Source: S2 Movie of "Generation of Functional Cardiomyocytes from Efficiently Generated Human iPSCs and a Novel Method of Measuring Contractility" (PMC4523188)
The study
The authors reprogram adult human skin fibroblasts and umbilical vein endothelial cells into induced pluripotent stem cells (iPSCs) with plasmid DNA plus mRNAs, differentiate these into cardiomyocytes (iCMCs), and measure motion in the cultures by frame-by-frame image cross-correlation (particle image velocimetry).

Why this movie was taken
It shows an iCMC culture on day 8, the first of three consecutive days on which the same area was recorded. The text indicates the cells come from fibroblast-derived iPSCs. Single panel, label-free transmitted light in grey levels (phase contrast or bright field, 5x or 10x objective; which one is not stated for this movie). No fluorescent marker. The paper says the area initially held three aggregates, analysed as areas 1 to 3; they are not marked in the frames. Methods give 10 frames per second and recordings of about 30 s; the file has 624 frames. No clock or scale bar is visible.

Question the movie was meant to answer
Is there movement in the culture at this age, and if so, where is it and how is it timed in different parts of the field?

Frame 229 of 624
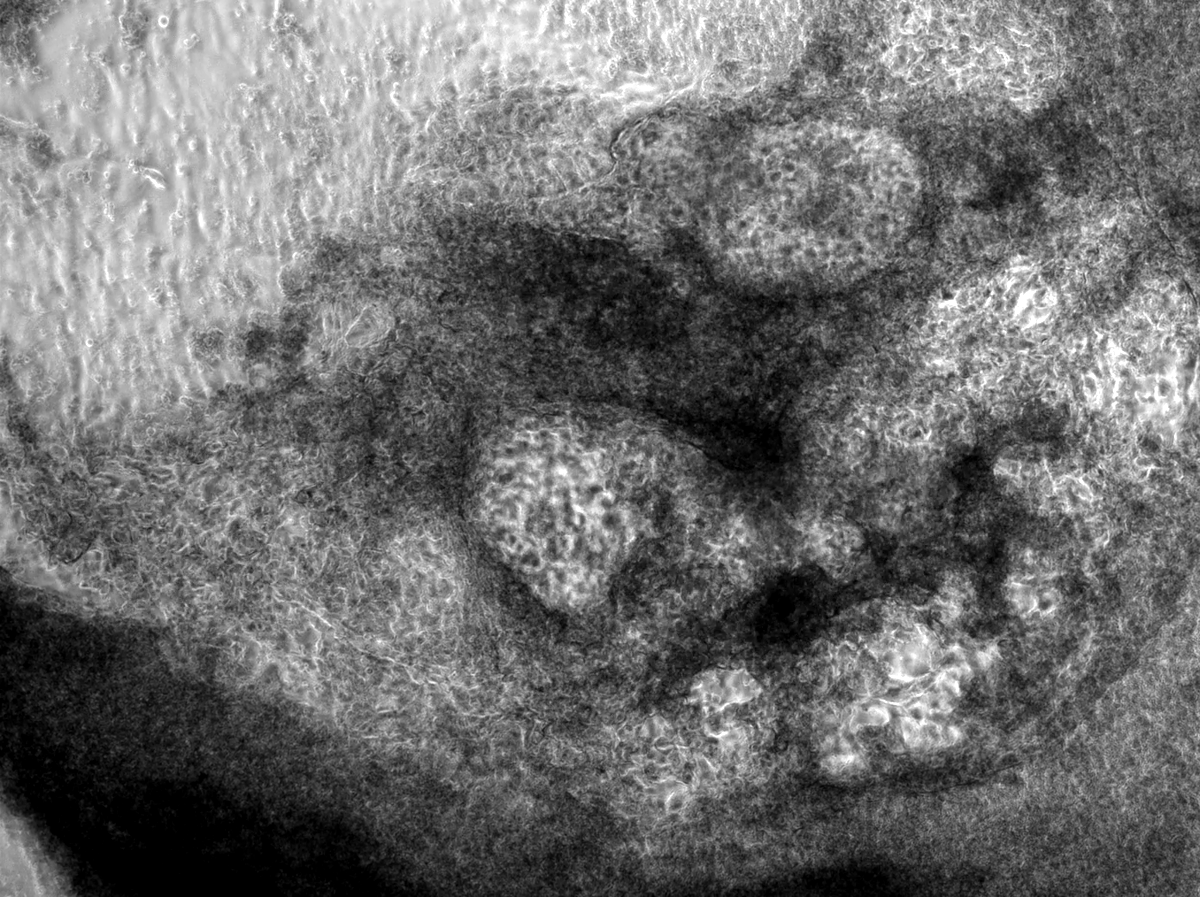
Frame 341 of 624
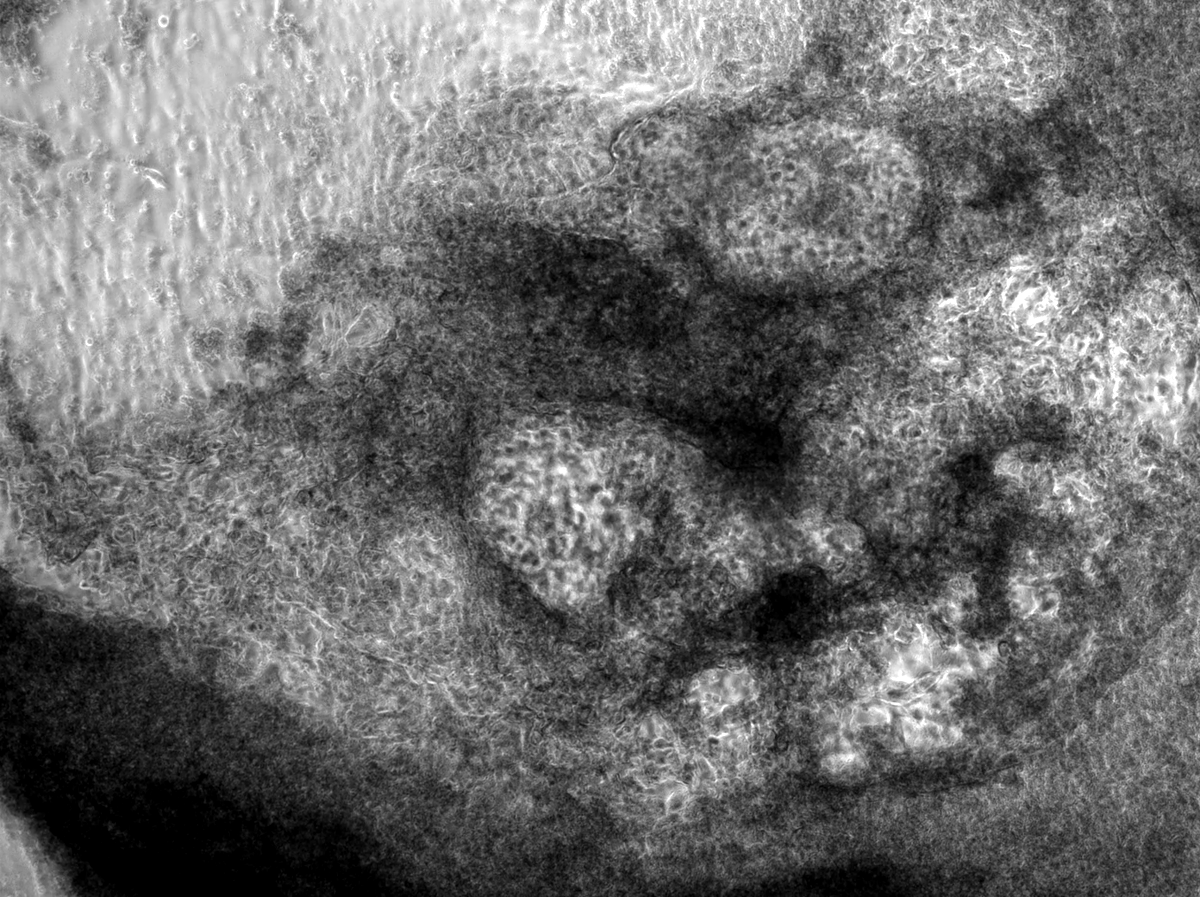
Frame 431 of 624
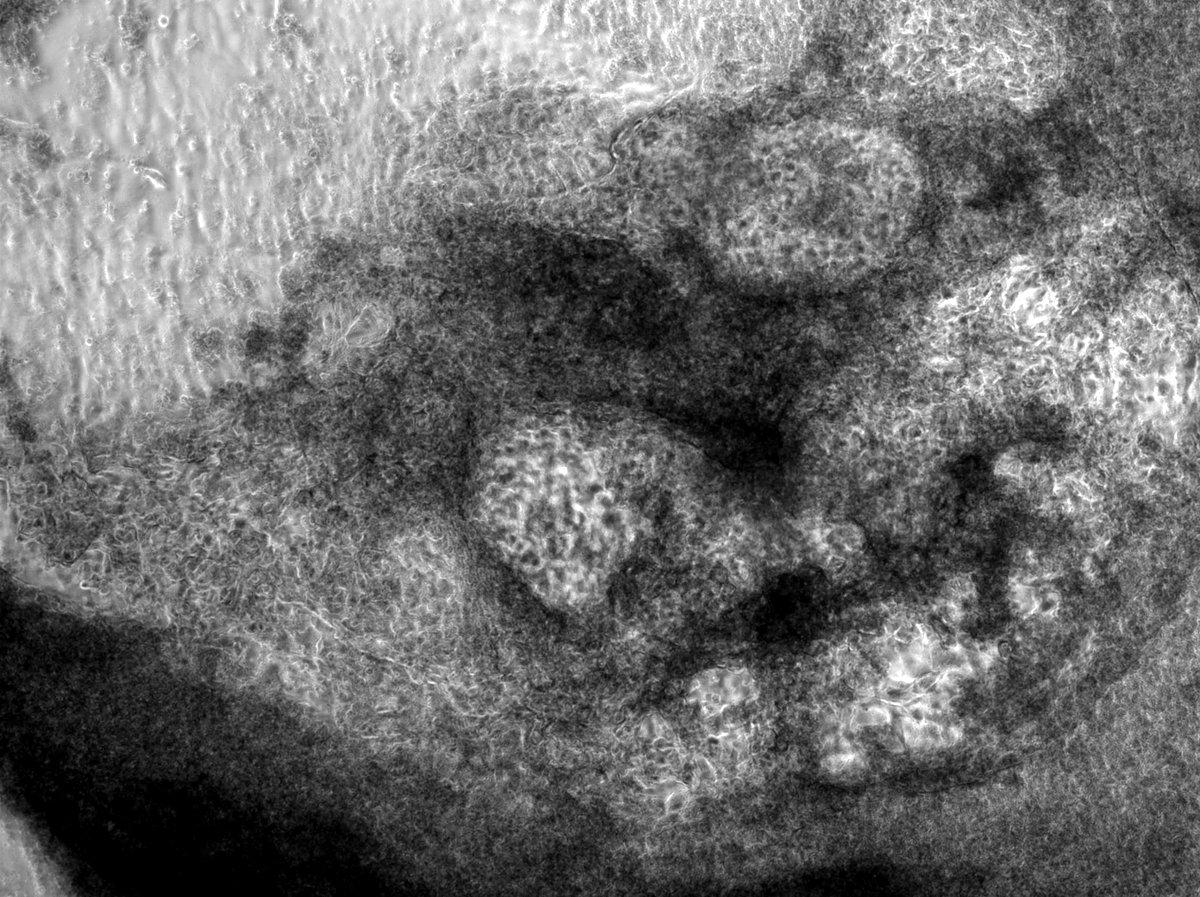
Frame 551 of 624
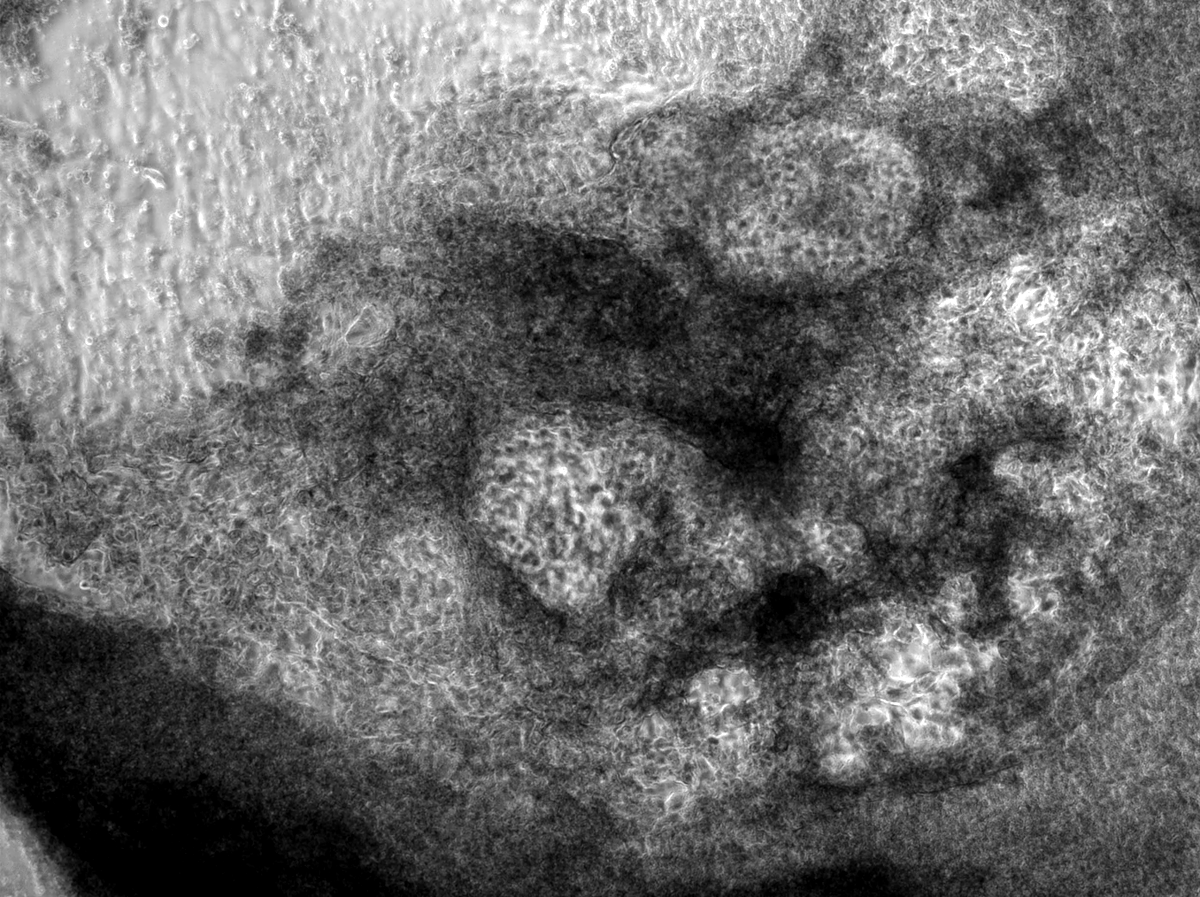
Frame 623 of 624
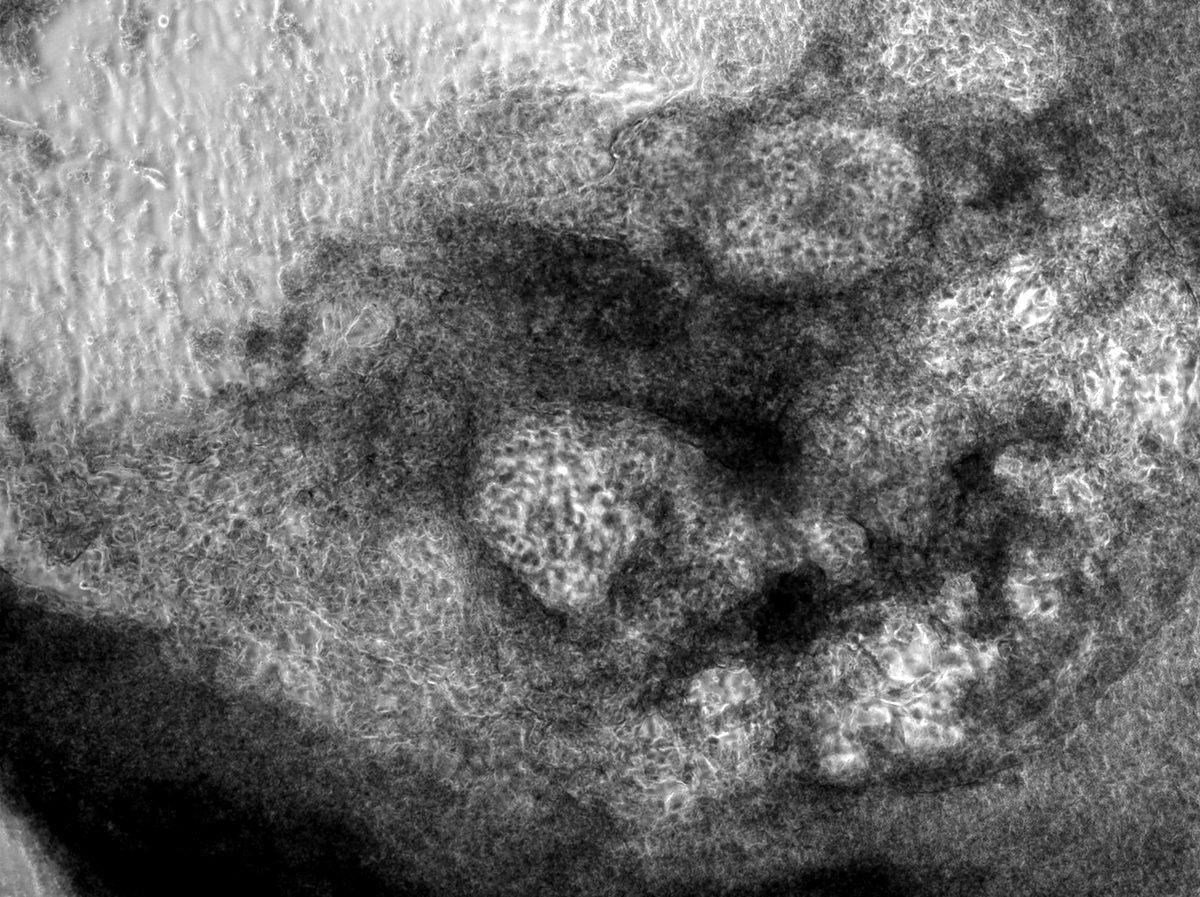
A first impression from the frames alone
Sheet-island-sheet triplets: a late crossing is followed by an early sheet-side beat. Seen: all four closely paired sheet-side beats (near 212/222, 239/250, 384/393, 602/614; about 0.45-0.6 s apart instead of about 1 s) have a second-territory contraction between them that starts 0.3 s or more after the first. Shorter lags were not followed by an early beat. Established: an impulse delayed long enough can return into tissue that has regained excitability (echo or reciprocating beat). Inference: this young tissue shows a lag-dependent echo at a weakly coupled border. A whole-field average rate would read it simply as irregular beating. A second-territory pacemaker that fires late and captures the sheet side would give the same triplet.

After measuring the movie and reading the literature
Late neighbour beats precede early second heartbeats
In one young human stem-cell heart culture, all eight times that one beating patch contracted late after its neighbour on two successive days, the neighbour beat again early, but the film cannot say whether a signal bounced back or the late patch fired by itself.

First, what was not tested: only motion was recorded, in one culture, so neither the electrical path nor cause can be shown. The test the reader proposed, altered movement order on the early beat, was run and is uninformative, because the sheet moves almost at once.

The day-8 culture holds two separately beating territories: A, the left sheet and upper tissue, and B, from below the central clump to the bright islands. A beats 31 times and B 20 times. Four A intervals are abnormally short (5.1-6.1 kept frames; all others at least 7.1). In 4 of 4, B contracts in between, 2.9-3.35 frames after the first A beat. None of 16 other A beats with a B partner (lags up to 2.34) is followed by an early beat. The split survives 17 of 18 choices of threshold and region, with one tie. It is a threshold, not a graded relation.

On day 9, same area, 4 of 4 late B contractions precede an early A beat and 2 of 2 earlier ones do not. Here the margin is thinner: 4 of 18 measurement choices give a tie and 2 miss one late B. One day-9 run starts with B, so "sheet first" is not universal. On day 10 everything beats together and no pair occurs. A different culture, S1, is regular.

Together, 8 of 8 late B contractions precede an early A beat, against 0 of 18 earlier ones. The simplest reading, about 80% likely, is capture of A by B once A has recovered. On day 9 the early beat follows B by 0.96-1.26 frames, matching B's usual lead over A. Day 8 has no such control, and its delays scatter from 1.8 to 3.0.

Why B fires late is unresolved. Echo (about 40%) is favoured by long B pauses and by locking of unpaired B beats to A (p 0.006). But locking is weak when all 20 B beats are used (p 0.03-0.08). B's own pacemaker (about 45%) is favoured because late day-8 B beats come 13.9-15.0 frames after the previous one (p 0.01, post hoc), because B sometimes leads, and because the lag drifts. Stretch remains possible.

Absolute times are uncertain twofold: Fig 7D2 spreads this file over 60 s, Methods say 30 s.

The paper plots the triplets but describes only asynchronous, irregular beating. The refractory gate is already in a parasystole model built on iPSC spheroids, and escape-echo pairs are known clinically. What is new is a clear spontaneous case in one culture.

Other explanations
(1) Late B is B's own pacemaker beat, which then captures A: ~45%, level with or slightly ahead of echo. For: late day-8 B beats come 14.99, 14.04, 13.93 and 14.01 frames after the previous B, tighter than random foursomes (p 0.01, post hoc); the lag drifts 2.2, 1.9, 0.9, 0.9, -0.9 while B runs at 8.5-9.4 frames; B leads A in three day-8 beats, two with a different order inside B; one day-9 late B (99.6) arrives on B's usual 14.3-frame cycle; B normally leads on day 9. Against: long B pauses (48, 22, 23 frames), B intervals from 8.5 to 48, and locking of unpaired B beats to A. (2) Stretch: B pulls on relaxed A, ~10%. Passive tugging across the border is visible; a ~2-frame delay that halves by day 9 fits conduction better (inference). Untested. (3) Independent A doublets with B by coincidence, ~4%: 0 of 8 early A beats lacked a B in between. (4) Artefact, ~1%. Non-discriminating results: order inside A on second beats (right minus left 0.37, 0.30, 0.12, -0.01 against -0.03 to 0.43 on others); order inside B on late beats matches crossing beats but also one self-started beat.

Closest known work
Nearest opened: PMC12900431, phase resetting of human iPSC-cardiomyocyte spheroids, with a two-pacemaker parasystole model having a refractory period and conduction delay; ectopic beats inside the refractory period are blocked and later ones expressed. Same gate, but in a model and patient ECGs with one-way influence, not two spontaneous regions of a culture. PMC5583397 (opened in passages): follow-up optical-flow paper; unsynchronised centres with progressively delayed phases at day 7, waves, then synchrony; no return or capture beats in passages read. PMC4352155 (opened): escape-echo bigeminy in a patient; slow retrograde crossing then a captured early beat. PMC9541716 (opened in passages): mechano-electrical feedback, background for the stretch rival. PMC4710702 (opened in passages): regional calcium synchrony in iPSC clusters. PMC5644204: abstract opening only. Left as new: the lag threshold seen spontaneously in one human iPSC culture on two successive days and its loss on the third.

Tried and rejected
Altered movement order in A: no clear reversal, limited by sampling phase. Movement order in B: does not separate crossing from self-started beats. Graded lag dependence: rejected, threshold only. Time since the last B as cause of late crossing: rejected; late-lag A beats come 10.6-12.1 frames after B, overlapping normal-lag ones at 11.0-11.2. Locking test with post hoc window: replaced by a phase test, weak on all beats. Even-numbered file frames were not decoded. Ten searches of open-access titles and abstracts found no matching pair phenomenon in iPSC cultures; absence there is not proof.

